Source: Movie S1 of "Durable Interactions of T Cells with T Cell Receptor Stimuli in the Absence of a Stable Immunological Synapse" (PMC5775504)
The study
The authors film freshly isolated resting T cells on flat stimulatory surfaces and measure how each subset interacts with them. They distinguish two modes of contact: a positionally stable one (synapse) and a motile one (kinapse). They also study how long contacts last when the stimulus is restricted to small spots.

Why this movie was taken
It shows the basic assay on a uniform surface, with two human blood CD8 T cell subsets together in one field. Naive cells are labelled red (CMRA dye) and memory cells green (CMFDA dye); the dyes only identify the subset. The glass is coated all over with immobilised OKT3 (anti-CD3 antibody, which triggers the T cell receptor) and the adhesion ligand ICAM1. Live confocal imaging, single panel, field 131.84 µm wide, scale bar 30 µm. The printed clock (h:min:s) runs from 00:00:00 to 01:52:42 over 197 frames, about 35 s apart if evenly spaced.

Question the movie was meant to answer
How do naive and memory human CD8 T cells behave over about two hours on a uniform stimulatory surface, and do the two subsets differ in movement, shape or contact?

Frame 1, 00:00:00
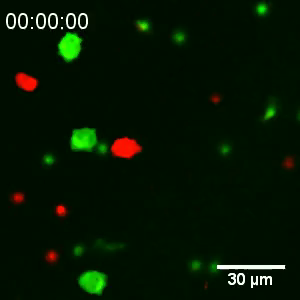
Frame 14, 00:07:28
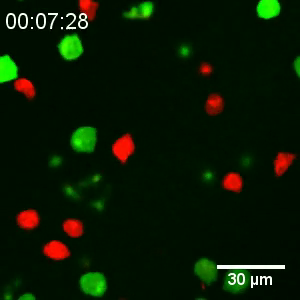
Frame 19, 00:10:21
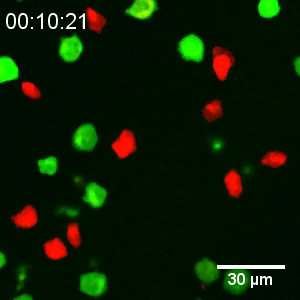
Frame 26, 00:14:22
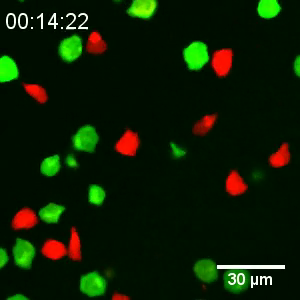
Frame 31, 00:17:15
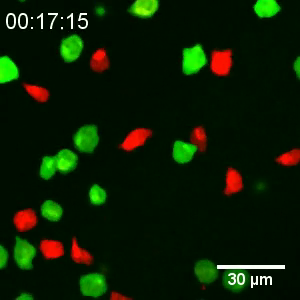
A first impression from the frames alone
The naive-memory motility contrast is inverted before spreading: unspread memory cells crawl, unspread naive cells mostly wait in place. Seen: in the first 17 minutes many dim memory contacts elongate and crawl (one about 27 µm in 5 min) before spreading and stopping. The dim naive contacts, such as the lower-left trio, stay small and round, shift only several µm, then spread. After spreading the pattern flips: memory mostly anchors and naive mostly travels. Inference: the subsets may differ in when motility is permitted, not in motility itself. Memory cells may search under weak adhesion and stop on signalling, whereas naive cells may need receptor signalling or adhesion to polarise. The background and the headline comparison describe only the post-spreading phase.

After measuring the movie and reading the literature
Some memory T cells crawl before spreading
In one field, 5 of 11 tracked memory T cell contacts moved about as stretched shapes before spreading on the stimulating surface, while all 6 early naive contacts stayed round; the numbers are too small to show a rule, and the same first author had already reported that memory cells move faster and attach more before stimulation.

The deciding tests cannot be run on this movie: there is no footprint image, calcium signal, surface without anti-CD3 or second field. The count that can be tested is not significant: 5 of 11 tracked memory contacts were elongated and mobile before spreading, against 0 of 6 naive ones (p=0.10). Adding two memory contacts judged by eye gives 7 of 13 and p=0.04; removing one crawler of mixed colour gives p=0.23.

When T cells settle on glass coated with anti-CD3 and ICAM1, a confocal slice first shows a small faint contact and later a broad bright one. The first reader proposed that before spreading memory cells crawl and naive cells wait, the reverse of what follows.

The shapes are real. Five memory contacts were stretched and moved at 4-10 µm/min after drift correction, while six naive contacts were round and moved at 2.5-3.6 µm/min. An automatic search found no dim stretched unspread naive shape. Most crawlers then spread and stopped. After spreading, naive track pieces moved 6.3 µm per 5.75 min and memory pieces 1.1 µm.

Several measurements cut the other way. Six memory contacts were round, with no detected speed difference from naive ones (p=0.24). Only two of five crawlers travelled straight; the others wandered or reversed. A small round naive-coloured body, cell or fragment, travelled 78 µm late in the movie at crawler speed. Round dots of both colours share a downward drift. Memory crawling also occurred near one hour. So what is seen is a mobile fraction among memory contacts; the cause is untested.

The proposed mechanism fares worse. In Figure 3B naive cells move at several µm/min with almost no contact area before calcium rise and spreading, on CCL21 and ICAM1. In Figure 2, weak anti-CD3 plus CCL21 makes both subsets less stable, but naive cells stay the less stable. Whether CCL21 was present in this movie is unknown.

I viewed Figures 1 to 4, S1 and S2 and found no comparison of the subsets before spreading on the uniform surface. The nearest result, PMC4323926 by the same first author, already shows memory-type human CD8 cells faster and more attached than naive-type ones on CCL21 and ICAM1 without anti-CD3, and that most naive-type cells leave no such contact. Moving naive cells could therefore be invisible here. What remains new is small: a possible instance of that contrast in the minutes before spreading on anti-CD3, in one field.

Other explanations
(a) Small sample and a mixed memory population: 6 naive contacts in one field; p=0.10 on tracked cells, 0.23 without mA. About 30% that no real subset difference in this phase exists.
(b) Visibility: naive cells may move without leaving a signal in the slice, since PMC4323926 found most CD45RA cells made no contacts of a few µm. Then the difference lies in contact, not movement. Lowering the red threshold found no hidden shapes, but that cannot reveal cells above the slice. About 35%, compatible with the best explanation.
(c) Passive swinging or flow: possible for mA and mE (straightness 0.06 and 0.44, negative turn cosine). Against it for mB and mD: straight, and against the shared drift. About 15% as the account of most crawlers.
(d) Dye effect: authors say results held when dyes were swapped, but not for this phase. About 5%.
(e) Stage drift or splicing: spread cells stay within about 4 px and frame differences are even. Under 2%.
These overlap and do not sum to one.

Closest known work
PMC4323926 (opened; TIAM, same first author): nearest. Same: co-imaged, dye-labelled human CD8 naive-type v memory-type cells, memory faster and more attached, small discontinuous contacts, before antigen. Differs: CCL21+ICAM1 with no anti-CD3, so no switch to spreading in the same cells. What is left as new: only that a similar contrast may appear in the minutes before spreading on anti-CD3, 5/11 v 0/6 in one field.
PMC5775504 (source, opened): memory stable, naive motile after attachment. Together the two papers predict the reversal.
PMC2707003 (passages opened): NK cells migrate on ICAM-1, activating ligand gives symmetrical spreading and stop; same logic, no subset contrast.
PMC6886582 (passages opened): transwell migration, not relevant.
PMC10562802 (title and opening only): CCL21 polarises naive T cells.

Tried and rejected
Common jitter moving all dots: mean r about 0, rejected, though a shared downward drift remains. Persistent crawling as a property of all crawlers: rejected, 2/5 straight. Hidden dim red crawlers: none at threshold 8. Automatic linking alone broke crawler tracks. 'Naive wait because they need receptor signalling' as a general rule: contradicted by Figure 3B. Restriction to the first 17 min: a later crawler seen. Literature searches found nothing closer than PMC4323926.

